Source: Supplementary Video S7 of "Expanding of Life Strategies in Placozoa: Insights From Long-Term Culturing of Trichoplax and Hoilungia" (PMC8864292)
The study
The authors keep four placozoan species in long-term culture and describe their feeding, behaviour, reproduction and response to injury. Placozoans are small, flat, transparent marine animals that glide on cilia. For injury tests, animals (1-2 mm in the regeneration experiments) are broken up by pipetting or cut into two parts.

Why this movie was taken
It belongs to the cutting experiments. Trichoplax adhaerens are filmed on clean glass, without an algal mat, before and after being split with a thin steel needle. There is no fluorescent marker; animals appear pale on a dark background inside a round dish. The white circle and letter R mark a cut site. Coloured circles are tracking overlays: red and yellow for the two halves of one animal, blue and cyan for the halves of a second. Magnification 5X, time-lapse 250X; no scale bar or clock is visible in the frames supplied, and the frame interval is not stated.

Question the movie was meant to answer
How does cutting an animal in two affect its locomotion, and how do the paths of the two halves compare?

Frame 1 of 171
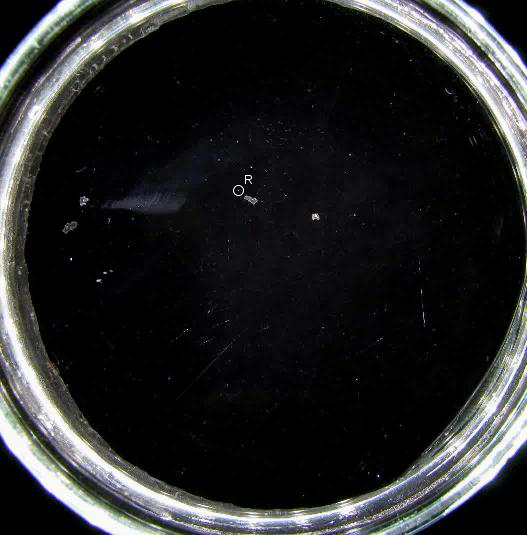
Trichoplax is a ciliated sheet without nerves, muscles or a fixed front end. From other work, its upper epithelium covers a layer of branching fibre cells, and its lower epithelium holds ciliated cells, which drive gliding, along with lipophil and gland cells, which serve digestion. The cilia push against the substrate, and the animal travels when enough of them pull in a common direction; mechanical coupling through the sheet and secreted peptides probably help align them. Epithelial contraction changes its outline. Clean glass removes the algal food that would otherwise make animals slow down and feed, so the paths should mainly reflect searching movement.

Cutting asks whether propulsion and steering are distributed. If they are, each half should carry a working ciliated sole and glide on its own, although wound closure and the smaller size might alter its speed or turning.

Four pale bodies with irregular outlines look like placozoans: a pair near the dish wall, one beside the cut mark R, and a compact, brighter one further across the dish. The compact one may be contracted or folded, since thicker tissue scatters more light. No tracking circles are present, so I cannot yet tell whether these are intact animals or halves, and one frame cannot show gliding.

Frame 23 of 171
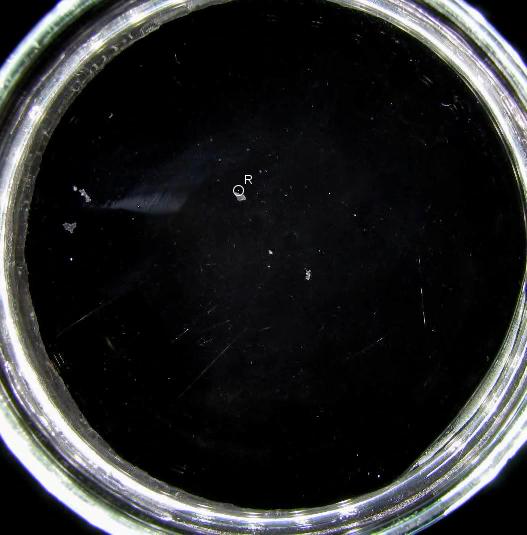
The animals on the glass are still reshaping more than they travel. The one by R swings its long axis around, rounds up, then shifts roughly one body length to reach the mark. The lower animal by the wall changes outline almost in place. Different parts of the ciliated sole are probably pulling in different directions, with epithelial contraction and relaxation adding to the reshaping, so little net thrust results.

The bright, compact body behaves differently. It jumps more than two of its own lengths in one frame, and by frame 3 the single clump has been replaced by two objects, a larger body that soon folds and stretches and a small particle beside it. Together they regain about the clump's area, so two pieces that were stuck together probably came apart as they settled, although the split itself is not caught. The two then wander along similar paths, and specks near the wall drift past the lower animal to collect beside the upper one. Shared motion suggests water is carrying unattached material, so this body is probably folded and poorly attached, and its displacement should not be counted as gliding. No needle cut is visible yet.

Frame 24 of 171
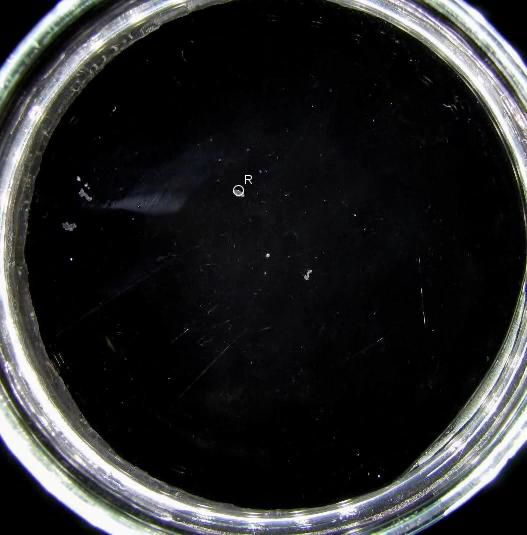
The animal at R glides about half a body length and now lies mostly inside the circle. Its outline changes little as it goes, so enough cilia on its sole are probably pulling the same way for a short net advance, in contrast to its earlier turning. It still looks like one piece, with no visible gap or paired fragment, so I see no cut yet.

The lower animal by the wall draws in its pointed lobe and spreads sideways without moving off, probably through local contraction and uneven ciliary pull. The upper one barely shifts while specks beside it separate and move away, so it appears to grip the glass as loose material drifts past.

The body further across the dish bends almost in place while two nearby specks move away from it. That weakens my earlier suggestion that water simply carries it with them; it may be at least partly attached and reshaping itself.

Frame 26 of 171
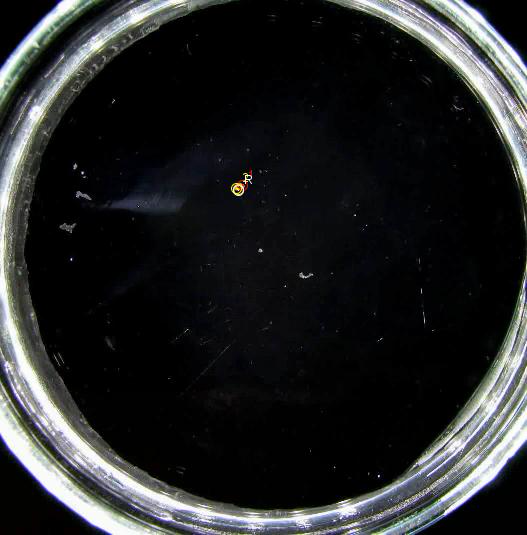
The needle reaches the animal at R, and the tracking circles then mark it as two halves, so this is the first cut. The blade would sever both epithelia and the fibre-cell layer between them, breaking the mechanical link that lets one part of the sole pull on another. The two circles start almost superimposed; once the needle is withdrawn, the red-tracked half lies slightly away from the yellow-tracked one, which stays near the cut site. This first gap could come from needle push, recoil of the cut edges or ciliary gliding, and the overlays hide the tissue, so independent propulsion is not yet shown. In other work on Trichoplax cut in half, fibre cells lined up along the wound within five minutes and the wound margins extended toward each other and fused after about an hour (PMC8639732); that repair is probably beginning here but cannot be seen.

The uncut animals by the wall keep reshaping with little travel, and the dish itself stays still, so the needle did not sweep them away. The body across the dish unfolds into a crescent nearly in place, further supporting its own reshaping over passive drift.

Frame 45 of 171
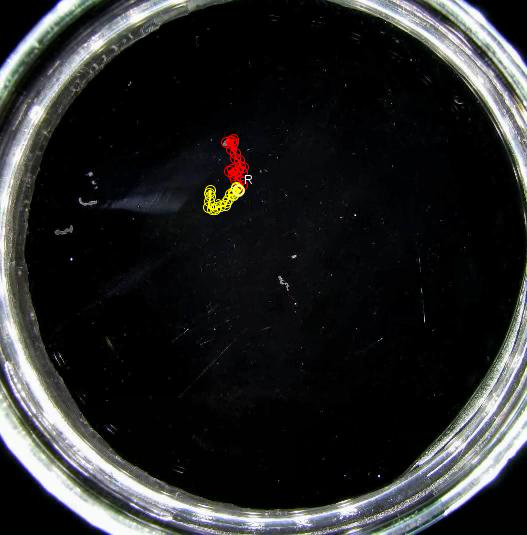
The two halves now glide independently, so each kept enough working ciliated sole to propel and steer itself. Half 1 (red track) first loops beside the cut site, then runs away fairly directly before circling at the far end. Half 2 (yellow track) lingers at the cut, leaves on a course about 120 degrees from its sister's, then hooks sharply back. Needle push or recoil of the cut edges could explain the first gap, but not these later, separate turns. The initial lingering may reflect wound contraction and ciliary realignment, although the uncut animal also moved haltingly. With the tissue link gone, each sole probably settles on its own heading.

Each half covers roughly the parent animal's length every five frames, about five times what the intact animal managed before the needle came. The uncut animals by the wall, which mainly stretch and curl, do not speed up in the same way, so the change follows the cut; smaller size, wounding or a looser hold on the glass could each cause it. The lower wall animal briefly draws out into a strand, then shortens. The body across the dish moves opposite to its neighbouring particle, so my early suggestion that shared water flow carried both now looks wrong; it probably glides and reshapes itself.

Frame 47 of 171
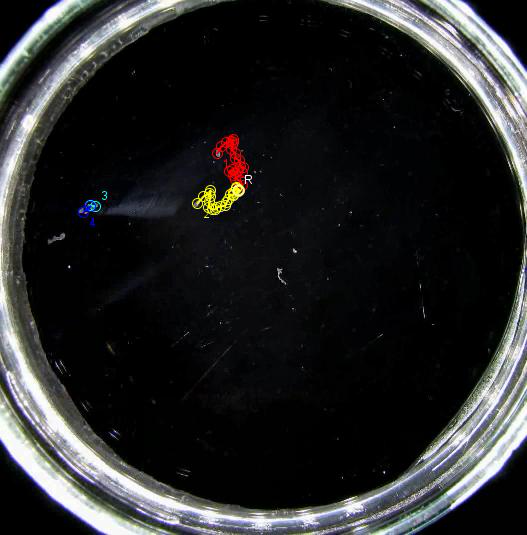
The second cut now divides the upper animal by the wall. The needle reaches it, and on withdrawal its tracks split: half 3 (cyan) stays near the cut, and half 4 (blue) lies just wallward, about one circle width away. The blade has probably severed both epithelia and the fibre-cell layer here too. So early a gap could still be needle push, recoil of the cut edges or the first ciliary thrust, so these halves have not yet been shown to propel themselves.

The first animal's halves both leave their turning points, half 1 (red) doubling back and half 2 (yellow) reversing again. Their steps are nearly parallel, and the uncut wall animal shifts the same way. The dish does slip toward that wall as the needle works, but by only about a sixth of each half's step, so water stirred by the needle is the likelier shared cause if there is one. This step adds little evidence for independent steering.

The body across the dish and its neighbouring particle also move in roughly the same direction as each other, so I dismissed shared flow there too firmly; their course differs from that of the halves, so any current is local rather than dish-wide.

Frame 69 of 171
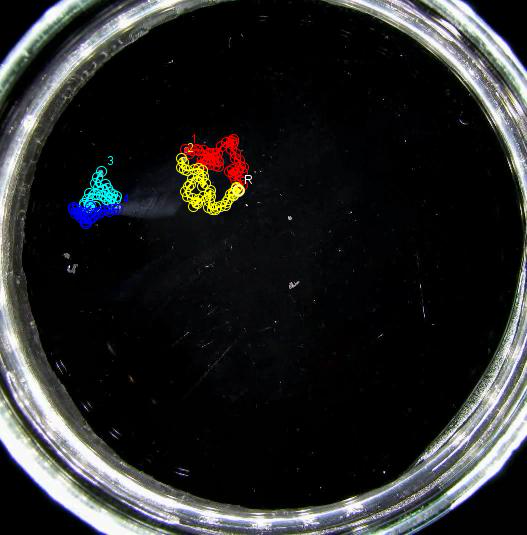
The second animal's halves now propel and steer themselves, repeating the result of the first cut. Half 3 (cyan) arcs away from the wall, then turns sharply and leaves the cut at an angle to its first course. Half 4 (blue) lingers wallward, loops, then heads back past the cut toward mid-dish. These different, delayed turns argue against needle push, recoil or one shared current. Each sole probably keeps realigning its cilia locally.

The first animal's halves converge: half 1 (red) circles before moving wallward, while half 2 (yellow) loops back and ends almost beside it. Chance meeting in winding searches could explain this, as could chemical attraction; I see no fusion.

The uncut wall animal glides to a stationary speck, draws out into a thin strand and breaks in two: the strand is whole at frame 66, pinched through at 67, and by 69 two pieces of about one third and two thirds of its tissue lie clear of each other. The needle did not touch this animal, so this is probably natural fission, with opposed ciliary pull stretching the bridge; in other work, poorly coordinated locomotion tears small fractures in the epithelium that contribute to fission (PMC10089153). A thread too fine to resolve could remain. The body across the dish and its neighbouring particle again part, favouring its own movement.

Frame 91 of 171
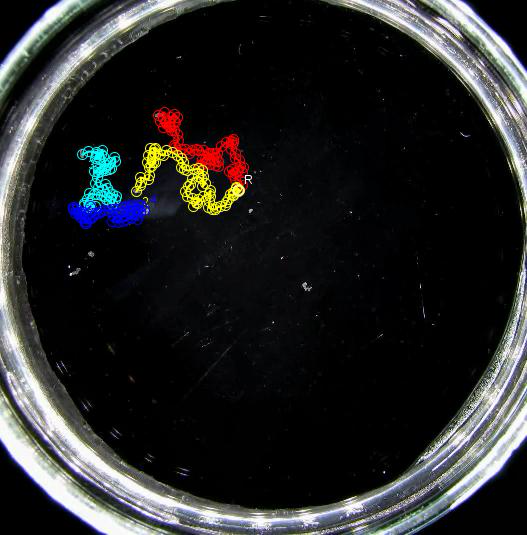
The halves of the first animal part again, so their earlier meeting now looks like chance rather than lasting attraction, and no fusion is seen. Half 1 (red) runs away fairly directly, then circles within a small area. Half 2 (yellow) continues wallward, turns sharply and ends near half 4 (blue), from the other animal. Half 4 advances, doubles back and advances again, while half 3 (cyan) hovers before turning wallward. Every half thus alternates runs with local turning, probably as cilia on its sole align and then lose their common direction.

The uncut wall animal's two pieces now travel separate paths with no visible bridge. The smaller one circles out and back; the larger one repeatedly stretches into a strand and shortens again, and their centres come to lie farther apart than the undivided animal was long. Each keeps its own area throughout, so fission is now the best reading, and each daughter evidently carries a working sole, as the needle-cut halves do.

The body across the dish shifts slightly away from the wall as its neighbouring particle travels steadily the other way. That particle may be a small placozoan, though surface drift remains possible.

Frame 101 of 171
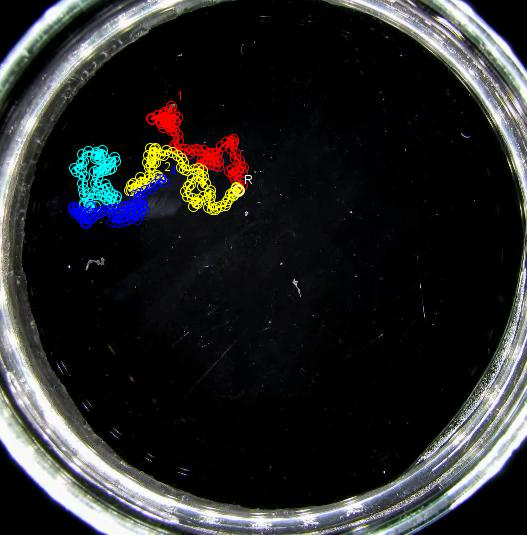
The second animal's half 3 (cyan) curves back toward its own cut site, closing a broad loop, while half 4 (blue) leaves its turning area in a fairly straight run away from the wall. Half 2 (yellow), from the first animal, shifts slightly wallward, then reverses and runs beside half 4, their circles overlapping for the last few frames. Half 3's opposite course argues against one dish-wide current, but local flow, contact between the two halves or chance could explain this pairing. The overlays hide whether their tissues touch. Half 1 (red) keeps circling before edging outward, so its cilia probably still lack a lasting common heading.

The uncut wall animal's two pieces stay clearly apart until frame 100, then touch in frame 101. The thin arch that spans them is the larger piece itself, which was stretching in the frames before and now reaches the smaller one. Contact after more than thirty frames of separate paths supports fission followed by a meeting of the daughters; whether they adhere or fuse cannot be judged from one frame. The body across the dish unfolds into a crescent and then a slender, branched strip, showing how strongly an uncut placozoan can deform while barely travelling.

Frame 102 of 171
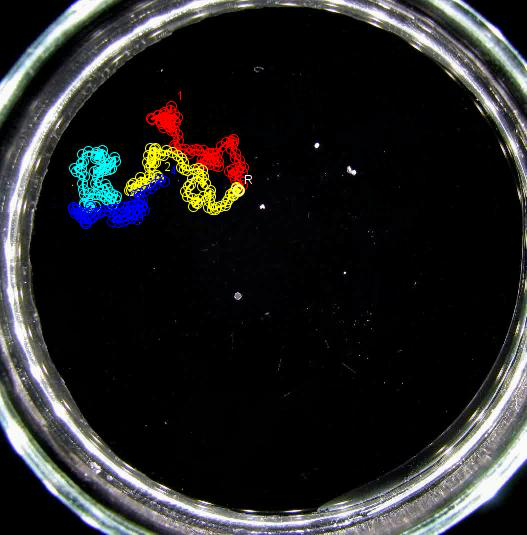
The animals did not make this change by gliding: the movie appears to cut to a new recording, probably of another dish, since the rim, the scratches and every pale body change together. The four tracks are carried over unchanged, and the pale tissue that lay in half 1's last circle is gone, so they say nothing about movement here. Whether the wall animal's two pieces, just touching, would part again or join therefore stays open, as does whether halves 2 and 4 touched.

The new field holds a grey, nearly round disc, probably a placozoan spread flat on the glass with its ciliated sole down. Three brighter, compact bodies, one of them two-lobed, may be contracted or folded animals whose thicker tissue scatters more light, perhaps after handling, though debris is possible. The two lobes could be a fold, two touching animals or early fission. No movement or new cut can be judged yet.

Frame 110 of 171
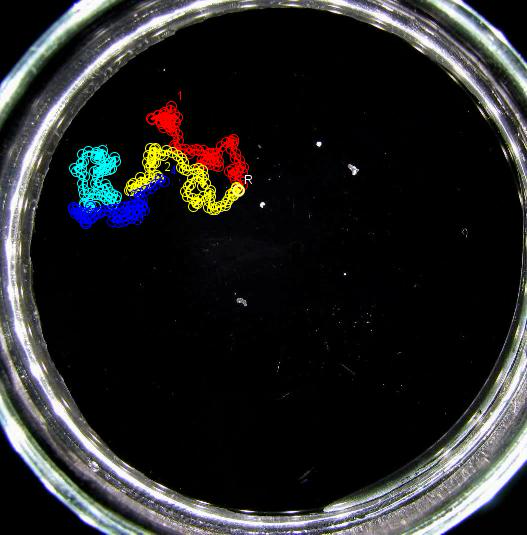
The uncut animals in this new dish reshape far more than they travel, as those in the first trial did. The two-lobed body changes from a bent, two-lobed clump into a three-cornered one almost in place, its area growing by about a fifth while it stays nearly as bright. A body that reshapes itself like this is probably a living, partly contracted placozoan rather than debris; one folded animal or two touching ones both remain possible. The grey disc keeps its round outline at first, then bends into a kidney shape and shifts only about half a body length, probably because opposite sides of its sole pull in different directions. The two compact bodies barely move, so I still cannot tell whether they are alive.

A faint, curved object sweeps along an arc toward the far wall, much faster than any of these bodies. Water or surface flow probably carries it, while the animals hold their positions, which suggests they grip the glass. No needle or new cut appears.

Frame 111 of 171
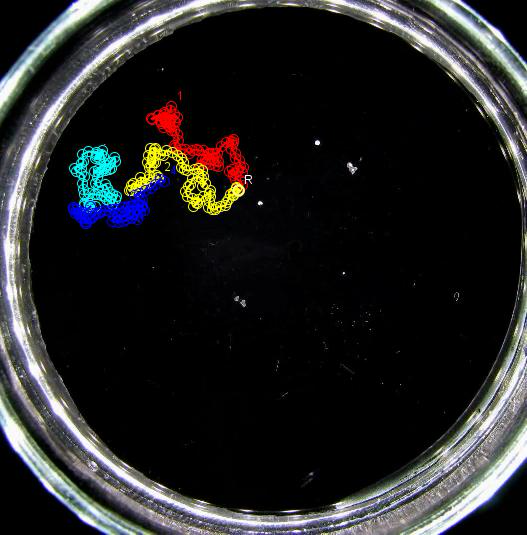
The grey animal is probably cut here. A single kidney-shaped sheet one frame earlier, it now appears as two lobes of about two fifths and three fifths of its tissue, with a clear dark gap between them. The dish slips in the frame just before and again now; elsewhere in the movie it slips only while the needle makes the second cut, so the animal was probably being handled. The needle itself is not visible, which keeps natural fission or a thin bridge possible, but the first trial's wall animal drew out into a visible strand before it divided, and no strand is seen here. If the sheet is severed, wound edges should now be contracting, and only later, diverging paths would show that each piece steers itself.

The small overall shift is dish movement, not gliding; the compact bodies move only a little beyond it, as if the water was stirred. The two-lobed body looks more notched, probably from local reshaping. The faint curved object keeps travelling through the dish, probably carried by flow.

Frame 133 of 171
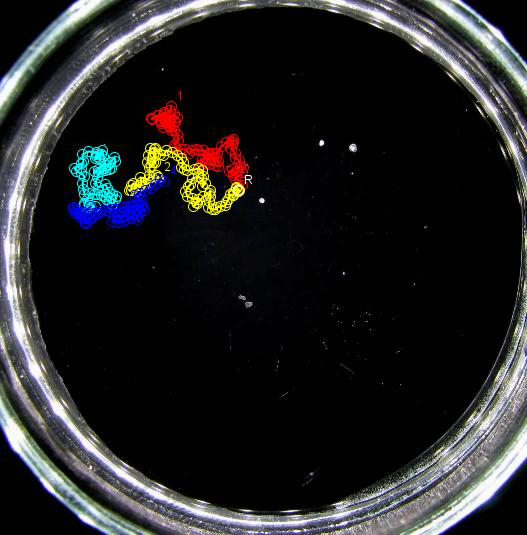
The grey animal's two lobes meet again at once, then flatten side by side into one broad, dim, notched sheet of nearly twice the earlier area, before contracting and separating by a clear dark gap from about frame 126. As the area doubles the tissue dims, so it is probably relaxing and thinning on the glass after handling. The two pieces that part again differ in size by about the same proportion as at the split. This fits two cut halves that came into contact without fusing, although early healing between them, or a thin bridge, remains possible. Unlike the first trial's halves, these lobes stay within about a body length and only turn their shared axis, so each has not yet been shown to steer itself.

The other two-lobed body elongates, then contracts into a brighter clump while travelling roughly one to two body lengths. Fixed specks nearby stay put, so it is probably gliding on its cilia. A small speck remains where it had been, perhaps a shed fragment or uncovered debris. The compact bodies shift only slightly, leaving their vitality uncertain. The faint curved object circles much of the dish, carried by flow or possibly swimming.

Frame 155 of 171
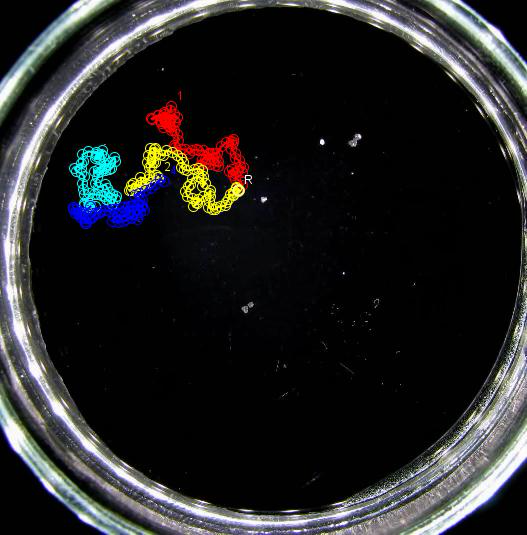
The grey animal's two pieces keep meeting and parting. They pull together into one compact mass, then separate again into lobes whose shared axis has swung by about a quarter turn or more, with little net travel. The pieces keep the same unequal sizes each time they part. That is expected of two separate halves sticking or bumping together, whereas one sheet folding at different places should divide differently each time; a narrow bridge holding them as a pair is still possible. Neither lobe has shown a path of its own.

The other two-lobed body unfolds from its bright clump, lengthens and narrows at the waist nearly in place. Its epithelium is probably relaxing while its two ends pull apart; the neck persists, so this is not yet fission.

The compact body beside R stays put until late, then loosens into a small notched shape, so it is probably a contracted placozoan beginning to relax rather than debris. The other compact body hardly changes.

The faint curved object sweeps around the dish again, keeping its looped form, which favours circulating water over gliding; the animals hold position, so they probably grip the glass.

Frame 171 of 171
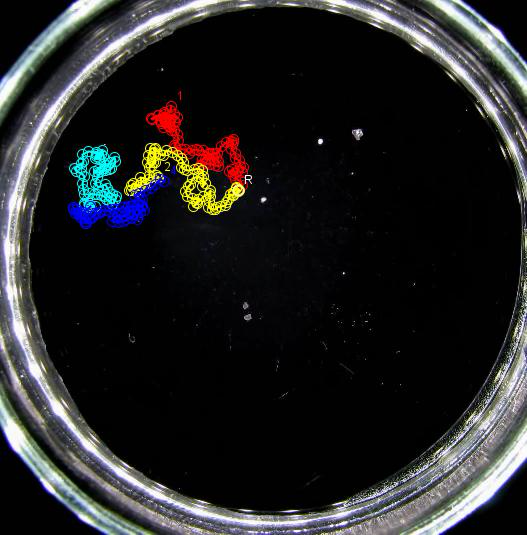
The grey animal's two pieces still touch early on, then from about frame 159 a clear dark gap opens and lasts to the end while their shared axis keeps turning. It is the longest gap in this dish, though only slightly wider than before, and the pieces keep their unequal sizes. This strengthens the case for two separate pieces, probably cut, but a bridge too thin to resolve remains possible, since they stay close and show no independent paths.

The other two-lobed body loses its waist and gathers into one compact, ragged sheet almost in place. Its lobes were therefore probably a fold or stretch of one animal, drawn together by epithelial contraction, rather than fission.

The compact body beside R soon rounds up again, so its loosening did not last as I suggested; it could be brief reshaping or a turning particle.

The movie's answer rests on the first trial: all four tracked halves travelled and turned on separate paths, so propulsion and steering survive cutting, and they covered far more ground per frame than their parents had. These two pieces barely travel, so separation alone does not guarantee fast gliding.

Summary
*Trichoplax* is a nerveless, muscle-free sheet that glides on the cilia of its lower epithelium and, from other work, contracts its epithelia to change shape. Before cutting (frames 1-24), the animal at R turned and reshaped, then made a short net advance. The needle reached it at frame 25. By frame 45 its halves had left on courses about 120 degrees apart, so each kept a working ciliated sole. The second animal was cut at frame 46, and by frame 69 its halves also took separate, turning paths. Through frame 101 all four alternated runs with local circling, probably as cilia aligned and lost their common heading. Half 3 looped back near its cut site. Meanwhile an uncut animal by the wall drew into a strand and divided at frames 66-69; its two pieces travelled apart until they touched at frame 101.

At frame 102 the movie apparently switches to another dish, with the old tracks left on screen. One animal there became two pieces at frame 111 as the dish was moved, probably by cutting, and the pieces met and parted until frame 171; another folded and unfolded. Without a clock, frames cannot be turned into minutes.

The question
Cutting does not abolish locomotion: all four halves propelled and turned themselves (frames 26-45 and 47-101), so neither function needs the whole sheet or one control site. They also moved faster than their parents had. Each half covered roughly a parent's length every five frames; the two intact parents covered about a fifth of that, and the uncut wall animal did not speed up comparably. Sister paths differed. Halves 1 and 2 diverged, met near frame 69 and parted again, although both ended wallward of their cut. Half 3 looped back while half 4 ran toward mid-dish. Sisters' steps were almost unrelated in direction, which argues against one dish-wide current, but not local flow.

Why they moved faster remains open. Only two animals were clearly cut, no uncut animal matched the halves in size, and a loose particle also wandered widely, so a weaker grip on the glass could contribute. The pieces in the second dish barely travelled.

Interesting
Cut halves outpaced their own parents (frames 1-24 against 26-101). Smaller soles may align their cilia more easily; in other work, larger animals move in a less ordered way (PMC10089153). Needle contact may instead stimulate searching. Confidence in the speed difference is fair, in its cause low. Track intact animals of matched sizes, needle-touched but uncut animals, and halves, while imaging ciliary beat direction.

An uncut animal divided without the needle (frames 66-69) into pieces of about one third and two thirds, which kept their sizes and moved separately for more than thirty frames. Opposed ciliary pull probably stretched and broke the bridge. Separation is clear at this resolution; a fine thread cannot be excluded. The grey animal's pieces, probably cut, also kept their sizes while meeting and parting (frames 111-171). Film at high magnification with a membrane dye to see whether a bridge persists and whether touching pieces fuse.

Halves 2 and 4, from different animals, approached and ran side by side (frames 91-101). This could reflect attraction, contact or local flow; chance is equally plausible. Compare many encounters with randomised tracks, using beads to map flow.

